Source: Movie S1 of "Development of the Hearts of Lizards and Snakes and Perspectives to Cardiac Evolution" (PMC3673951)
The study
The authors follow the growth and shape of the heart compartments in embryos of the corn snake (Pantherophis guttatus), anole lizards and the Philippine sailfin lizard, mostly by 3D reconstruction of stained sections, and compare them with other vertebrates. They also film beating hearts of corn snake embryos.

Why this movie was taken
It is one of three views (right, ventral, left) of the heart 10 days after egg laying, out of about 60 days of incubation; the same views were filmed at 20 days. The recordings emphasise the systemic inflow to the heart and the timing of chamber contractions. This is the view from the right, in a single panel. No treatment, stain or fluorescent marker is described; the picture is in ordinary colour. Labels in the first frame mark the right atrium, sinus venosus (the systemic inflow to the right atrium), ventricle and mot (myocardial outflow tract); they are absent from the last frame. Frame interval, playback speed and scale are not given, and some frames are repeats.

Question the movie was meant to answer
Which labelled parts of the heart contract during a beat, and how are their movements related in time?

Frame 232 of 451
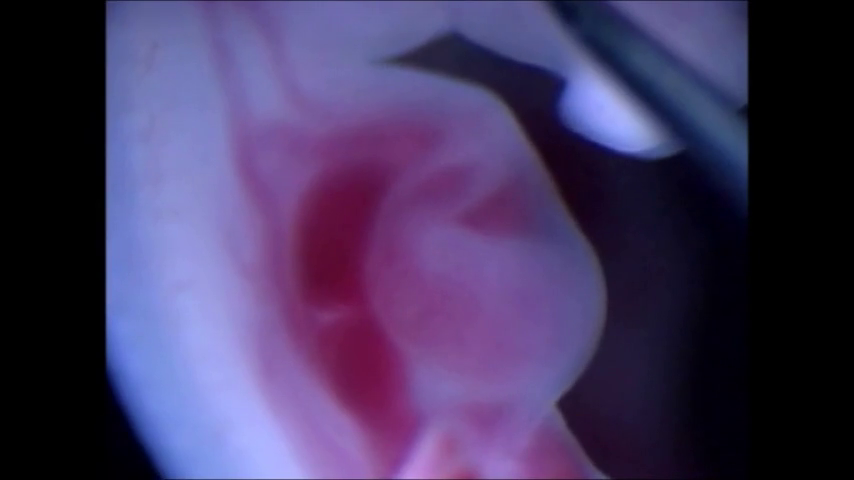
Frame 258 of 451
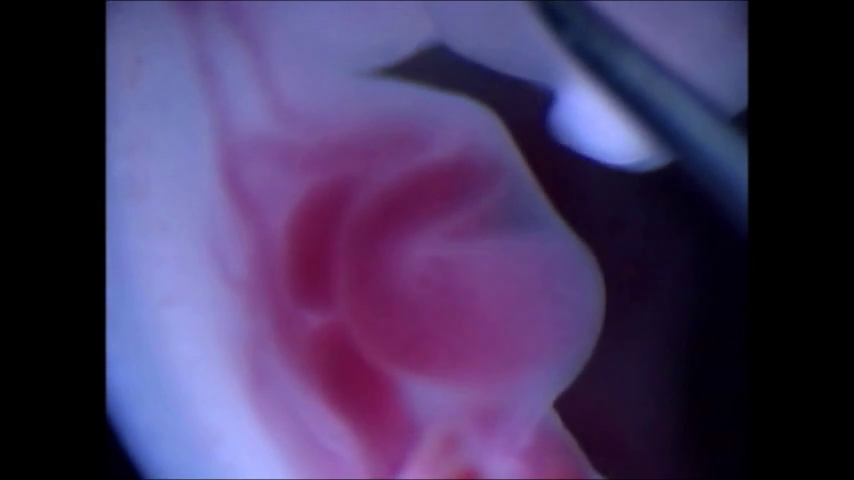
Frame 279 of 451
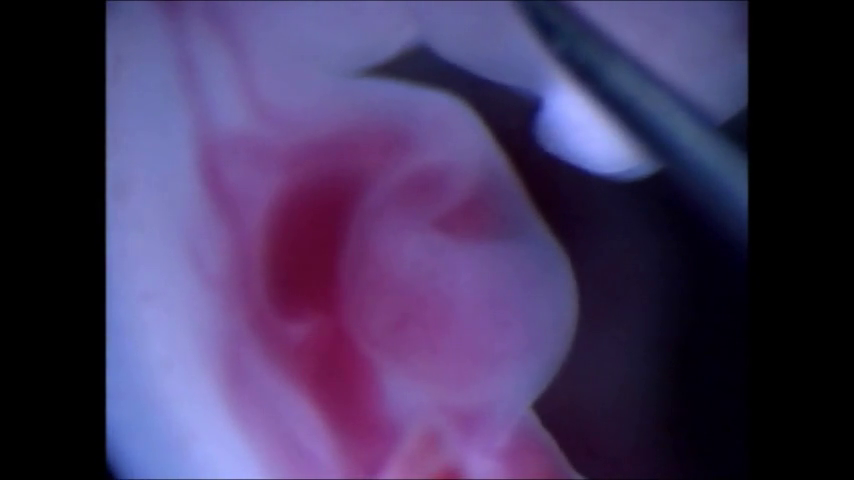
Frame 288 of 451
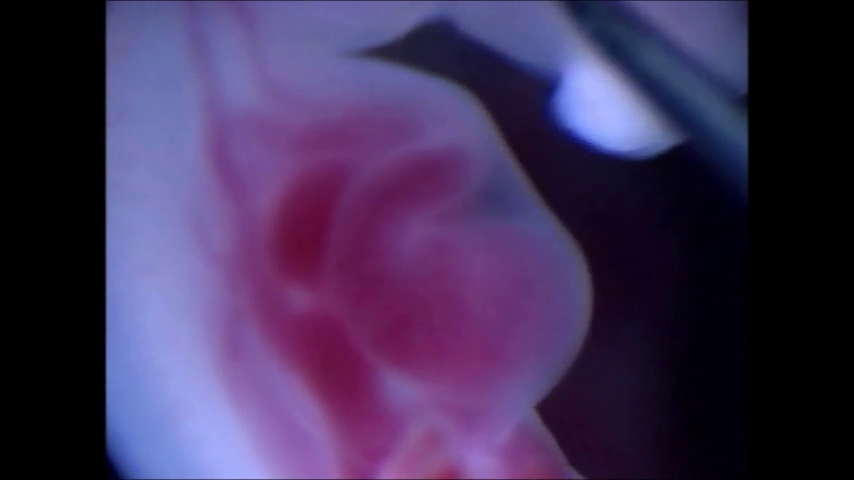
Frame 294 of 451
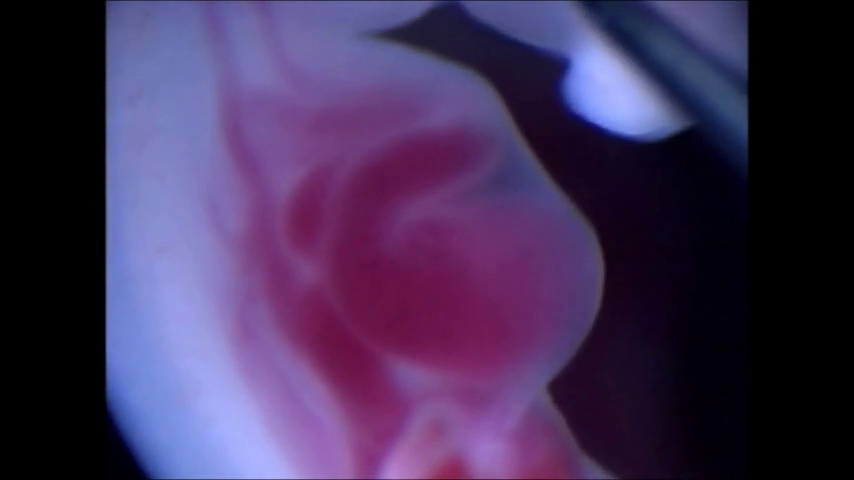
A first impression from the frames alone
The sinus venosus narrows and pales before every atrial contraction. Seen: in each filmed beat the sinus narrows and loses blood colour while the right atrium is still full and the ventricle is small and pale (193, 283, 322-324, 364, 409-412, 451). About 8-9 frames later, in a cycle of 42-43 frames, the atrium empties and the sinus widens and darkens (206, 294, 335, 373-376). The ventricle cannot be covering the sinus at that phase, and in later beats the dorsal sinus wall moves inward against the drift of the embryo. Established: other reptiles have a contractile sinus and a sinuatrial delay. Inference: at 10 days after laying the sinus is already a separate pumping step that tops up the atrium. This bears directly on the question of the film, so it is important but not unexpected.

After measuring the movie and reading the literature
Vein chamber squeezes before the snake embryo's atrium
In all six complete beats measured in one 10-day corn snake embryo, the chamber that collects blood from the body veins narrows and pales about a fifth of a beat before the right atrium empties, a sequence the film's authors already reported.

The question is whether the venous inflow chamber of a 10-day corn snake heart empties as its own step before the atrium. In this film it does, and the paper already says so.

What could not be shown comes first. Colour film cannot tell active squeezing from passive drainage, and no electrical or pressure record exists for this embryo. Of the two other 10-day films, the ventral one is obscured and drifting, and fixed boxes on the left view showed no clear paling, although the authors printed 'Initial contraction' on the sinus there. I read the paper before finishing the measurements.

Seen. After the title freeze and removal of drift, sinus blood density stays steady or rises through most of atrial filling, then drops once per beat, with minima at 155, 198, 241, 283, 325, 368 and 410. In 6 of 6 complete beats the sinus narrows by about 30%, and its half-emptying leads that of the atrium, by 9.4 +/- 0.7 frames in a 42-43-frame cycle. In the nine frames before each minimum the sinus loses 0.40-0.62 density units while ventricle and body wall change by no more than 0.09. The wall can be watched moving inward and out again. Ventricular overlap, drift and repeated frames do not explain this.

The order repeats at 20 days: in the left view in 5 of 5 beats, 10-11 frames before the left atrium empties in a 54-frame cycle, and in the right view in 4 of 4 beats, though one of its four atrial falls could not be timed cleanly. The 20-day ventral film is only probable.

Inferred. Contraction of sinus muscle with a sinuatrial delay is the best reading. The further claim that it tops up the atrium is not shown at 10 days: atrial signal rises no faster while the sinus narrows, in 5 of 5 beats, although the junction moves towards the sinus. In the 20-day right view the atrial signal does step up with the sinus drop, in 4 of 4 beats. With one film per age and different views this comparison is weak.

Known. The paper reports sequential contractions of sinus, atria and ventricle and caval veins contracting before the atria. Its figures and table that I opened show anatomy and timing of appearance only. Jensen 2017 shows the delay electrically in lizards and pythons and a 'sinal kick' in adult pythons; a review cites sinus-before-atrium contraction in reptiles to 1907.

What is left is a number for one embryo. The observation is sound and ordinary, so it scores low.

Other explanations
1. Passive drainage of the sinus into a relaxing atrium, about 5%. For: the atrium is filling throughout and fills no faster when the sinus narrows at 10 days. Against: sinus density is steady or rising through most of atrial filling and falls abruptly only at the end. Film cannot exclude it; silencing sinus muscle would.
2. Ventricle covering or pressing the sinus, <1%. Against: ventricle pale, nearly constant in that window (+0.02 to +0.09).
3. Drift, focus or repeated frames, <1%. Against: survives stabilisation, body-wall control changes by at most 0.09 against 0.40-0.62, repeats are confined mainly to the title freeze.
4. Sinus thinned by pull of the moving junction, about 1%. Against: the junction moves towards the sinus, which should shorten it.

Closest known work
PMC3673951 (source, passages opened): same embryo films and same sequence; I found no lag or width there.
PMC5532247 (Jensen 2017, passages opened): sinuatrial delay by electrical mapping in Anolis and Python; sinus pressure rises before atrial pressure in adult python with a 'sinal kick'; Anolis sinus horns contract from first appearance in the embryo. Same mechanism with direct evidence, other species.
PMC6481585 (2019, passages opened): states that the reptile sinus contracts before the atria and helps filling, citing Keith and Flack 1907.
PMC10485058 (only the search opening read): teleost sinus as a smooth-muscle vessel; a different question.
Left as new: only the number, a lag of about 22% of a beat in one embryo.

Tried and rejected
Direction along the sinus: half-fall times at six points differ by less than about 0.7 frame with scatter 0.2-0.5, so no direction can be read; the lowest point failed at the frame edge.
Area cross-correlation of sinus and atrium (lag -16) was spoiled by threshold saturation and ventricular overlap; replaced by density half-fall times.
A check lags for S2, S3 and S4 are not used; fixed boxes were dominated by neighbours or movement. S4 and S6 timings come from local boxes with controls.
S3 left-horn boxes gave no clear drop: inconclusive, though it goes against the claim.
Two scripts failed or stopped part-way. The paper was read before the measurements were complete, so they were not blind.

